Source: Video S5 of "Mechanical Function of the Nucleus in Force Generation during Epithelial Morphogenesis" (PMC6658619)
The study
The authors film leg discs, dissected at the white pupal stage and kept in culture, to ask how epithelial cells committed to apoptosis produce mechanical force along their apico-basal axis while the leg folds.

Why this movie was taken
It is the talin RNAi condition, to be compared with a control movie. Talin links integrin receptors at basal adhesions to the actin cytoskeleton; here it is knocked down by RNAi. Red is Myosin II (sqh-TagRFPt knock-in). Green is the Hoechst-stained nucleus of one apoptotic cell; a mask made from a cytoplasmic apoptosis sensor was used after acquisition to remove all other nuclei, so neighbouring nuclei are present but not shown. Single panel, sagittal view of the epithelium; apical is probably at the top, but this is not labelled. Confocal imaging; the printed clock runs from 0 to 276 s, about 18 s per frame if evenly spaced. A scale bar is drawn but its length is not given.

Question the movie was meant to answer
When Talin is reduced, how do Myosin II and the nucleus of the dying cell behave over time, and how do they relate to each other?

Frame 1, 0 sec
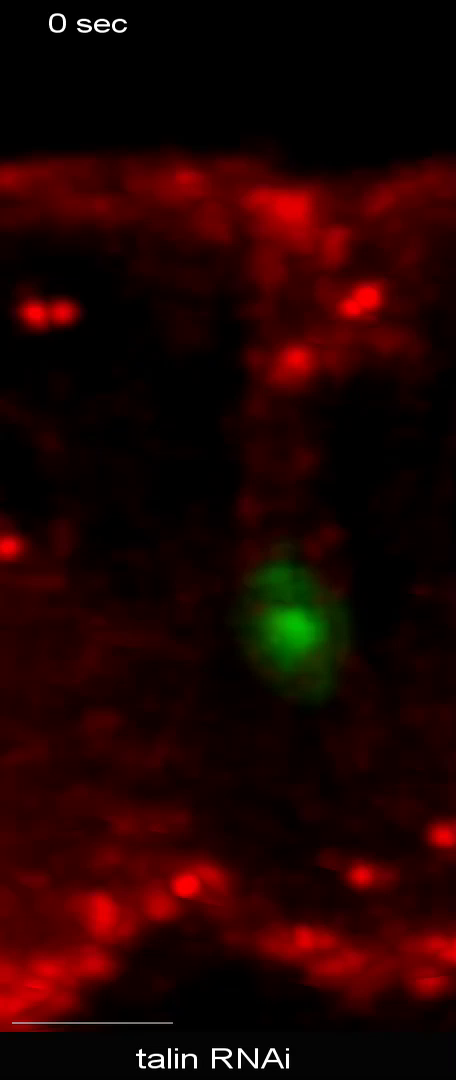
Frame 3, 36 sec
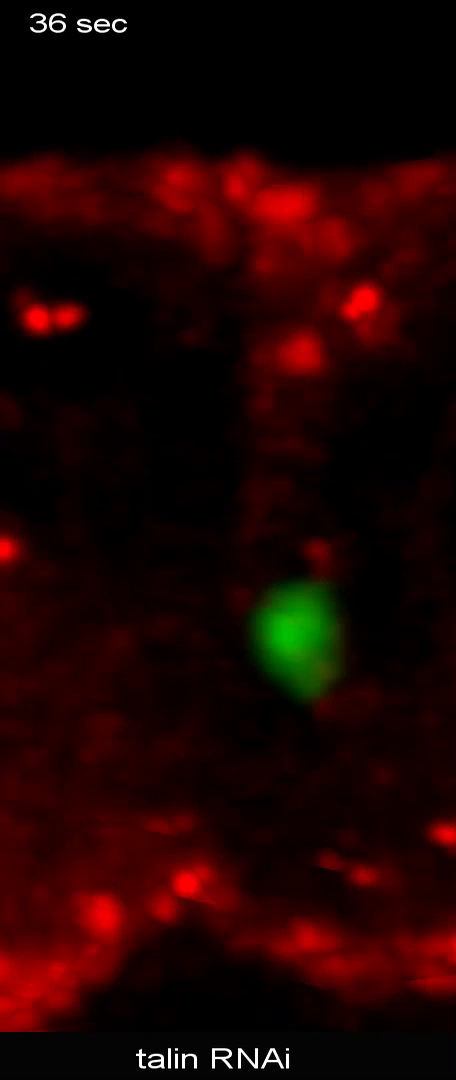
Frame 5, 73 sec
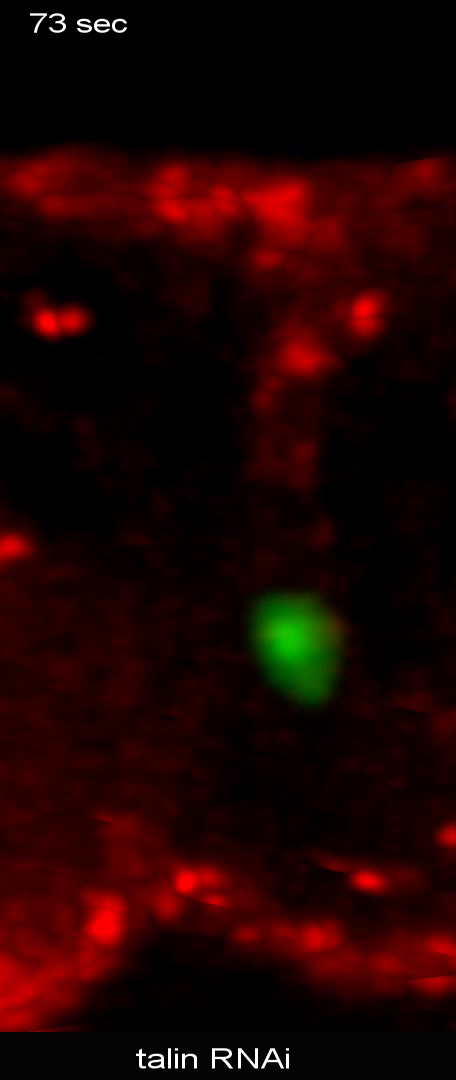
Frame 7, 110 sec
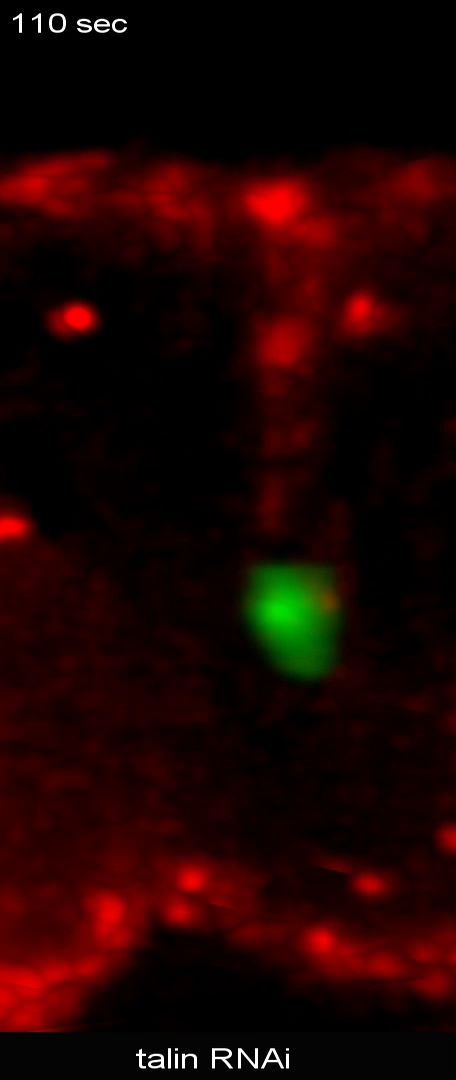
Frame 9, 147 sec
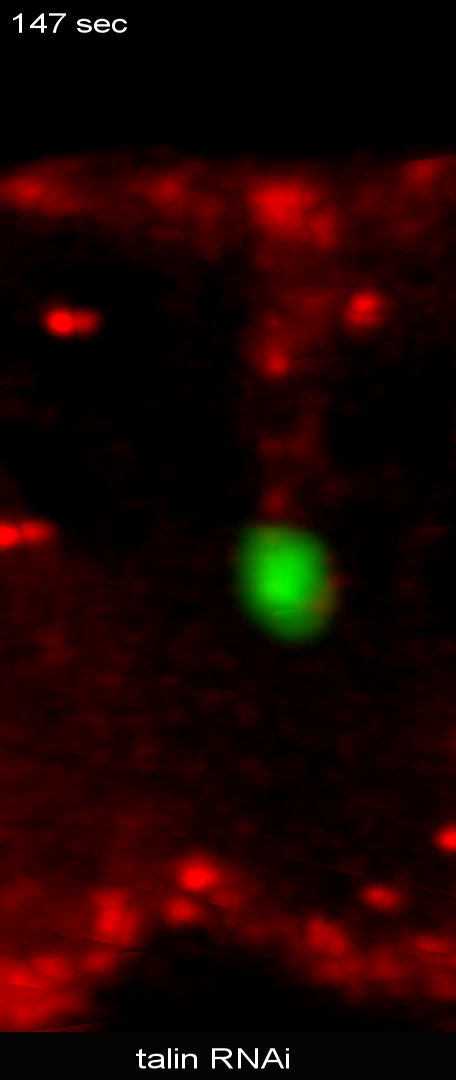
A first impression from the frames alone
The apical dip relaxes before the nucleus starts to rise. Seen: a shallow dip over the column at 0-36 s has largely gone by 73-92 s. The nucleus makes its first clear rise only by 110 s and the dip does not return. Inference: if one rigid link pulled both ends, loss of basal hold should release the apex and free the nucleus together. A delay of one or two frames suggests that load was lost first, or that the column was rebuilt before it pulled again, now moving the nucleus instead of the apex. The dip is small, so its link to tension is uncertain.

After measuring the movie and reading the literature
A surface dent relaxes before the nucleus rises
In one fly-leg cell dying with little talin, a shallow dent in the tissue surface relaxes about 20 to 40 seconds before the nucleus climbs, while the nucleus shifts slightly the other way; whether tension was lost is untested.

What cannot be tested comes first. This is one event in one cell. Nothing here measures tension, no other movie opened lets the order be checked, and frames 1 and 2 are the same image, so the deep dip rests on two independent pictures.

Within that limit the observation stands. The faint outer contour has a local dip of 15 px that falls to 12, 4, 3 and 0 px in frames 3-6; elsewhere it never exceeds 7.6. I first suspected that myosin was filling the notch. That was partly circular, so I ran two more tests. Scaling the threshold to apical brightness leaves the closure intact. Registering texture shows the surface at x=250-420 lifting 7-14 px by frame 5 while other patches move -4 to +6 and the basal line stays within 2 px. The nuclear core climbs only from frame 6 to 7, one to two frames later.

Results against it remain. The dip is centred about 50 px beside the column. A fixed threshold of 40 and half-maximum edges show it returning or persisting at frames 9-11; registration instead keeps the patches there raised. Patches below the edge disagree in places, with some fits at the search limit. If the bar is 5 um, the lift is only 0.2-0.4 um.

While the surface lifts, the column bead moves 5-12 px apically and the nuclear core 12 px basally. Separation of the two ends is what the authors see after cutting the cable: the apex is released, and the nucleus moves basally in 9 of 16 cases. A weak early pull that lapses before the nucleus is lifted is therefore my leading reading (about 45%), with independent apical change next (35%). That load fell is inference. That talin loss caused it is untested: talin is low throughout, and the nucleus at first moves basally, not freely up.

The paper partly contains this. Figure 5B draws the dip at 0', contact and ascent from 1'39'', and a flat surface by 2'26'', without comment. Its model joins apical deformation and nuclear rise in one step. Most talin RNAi cells show no dip, but a minority do.

The dip measure finds the known column-centred dips in controls S1 and S2, but these lack a nucleus; S4's tilted surface defeats it, and I withdraw my earlier negative there. The nearest opened papers are the source and PMC6609679; what is new is the order in this single cell. Many cells with a membrane marker, and cuts before and after relaxation, are needed.

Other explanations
R1 (about 35%). Apical myosin or shape change in neighbours, unrelated to the column. For: the off-centre dip, and apical-band red rising 73 to 84 then falling to 63. Against: texture moves as a block and brightness-scaled contours still close. My earlier point that red fills the wedge is circular: a lifting surface does the same.
R2 (about 12%). Rendering, focus or mask effect. For: frame 1 = frame 2, nuclear halo until frame 3, processed 3D data (Fig. S4). Against: gradual over frames 3-6, still basal line.
R3 (about 8%). Sudden loss of basal hold caused by talin loss, freeing apex and nucleus. Against: no release event is seen, talin is reduced throughout by design, and the nucleus first goes basally. No control of this order.

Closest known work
PMC6658619 (opened, source) is nearest: transient apical dip in controls, rare in talin RNAi, two-ended recoil after cable cutting. Left as new: an uncut talin RNAi cell in which the apex relaxes and the nucleus shifts basally before ascent, 1 event in 1 cell. PMC6609679 (opened, passages): transient apical deformation with a myosin cable in Snail-expressing leg cells; no order of apex against nucleus in those passages. Monier 2015 not opened. Six searches in all were not exhaustive (28 gave no report of the order).

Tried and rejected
Myosin filling the notch as the lead explanation: my first choice, lowered after brightness-scaled contours and patch registration. Positive control of the dip measure passes: S1 peaks at 23-28 px and S2 at 25-28 px at the visible column dip; in S2 at threshold 60 later frames give spurious values up to 39. It fails in S6 (contour undefined at threshold 30, scattered 6-24 px at 60) and S4 (tilt). Drift: rejected, basal line within 2 px. Bleaching: mean red falls only 39.0 to 37.4 in frames 1-6. Nuclear ascent as a mask effect: rejected, over 150 px. The basal shift by mask centroid (27 px) is inflated by the halo; the core gives 12. A lag statistic: not possible from one event. The right-hand bright dot moves basally by up to 14 px while the surface above lifts, and is unexplained.

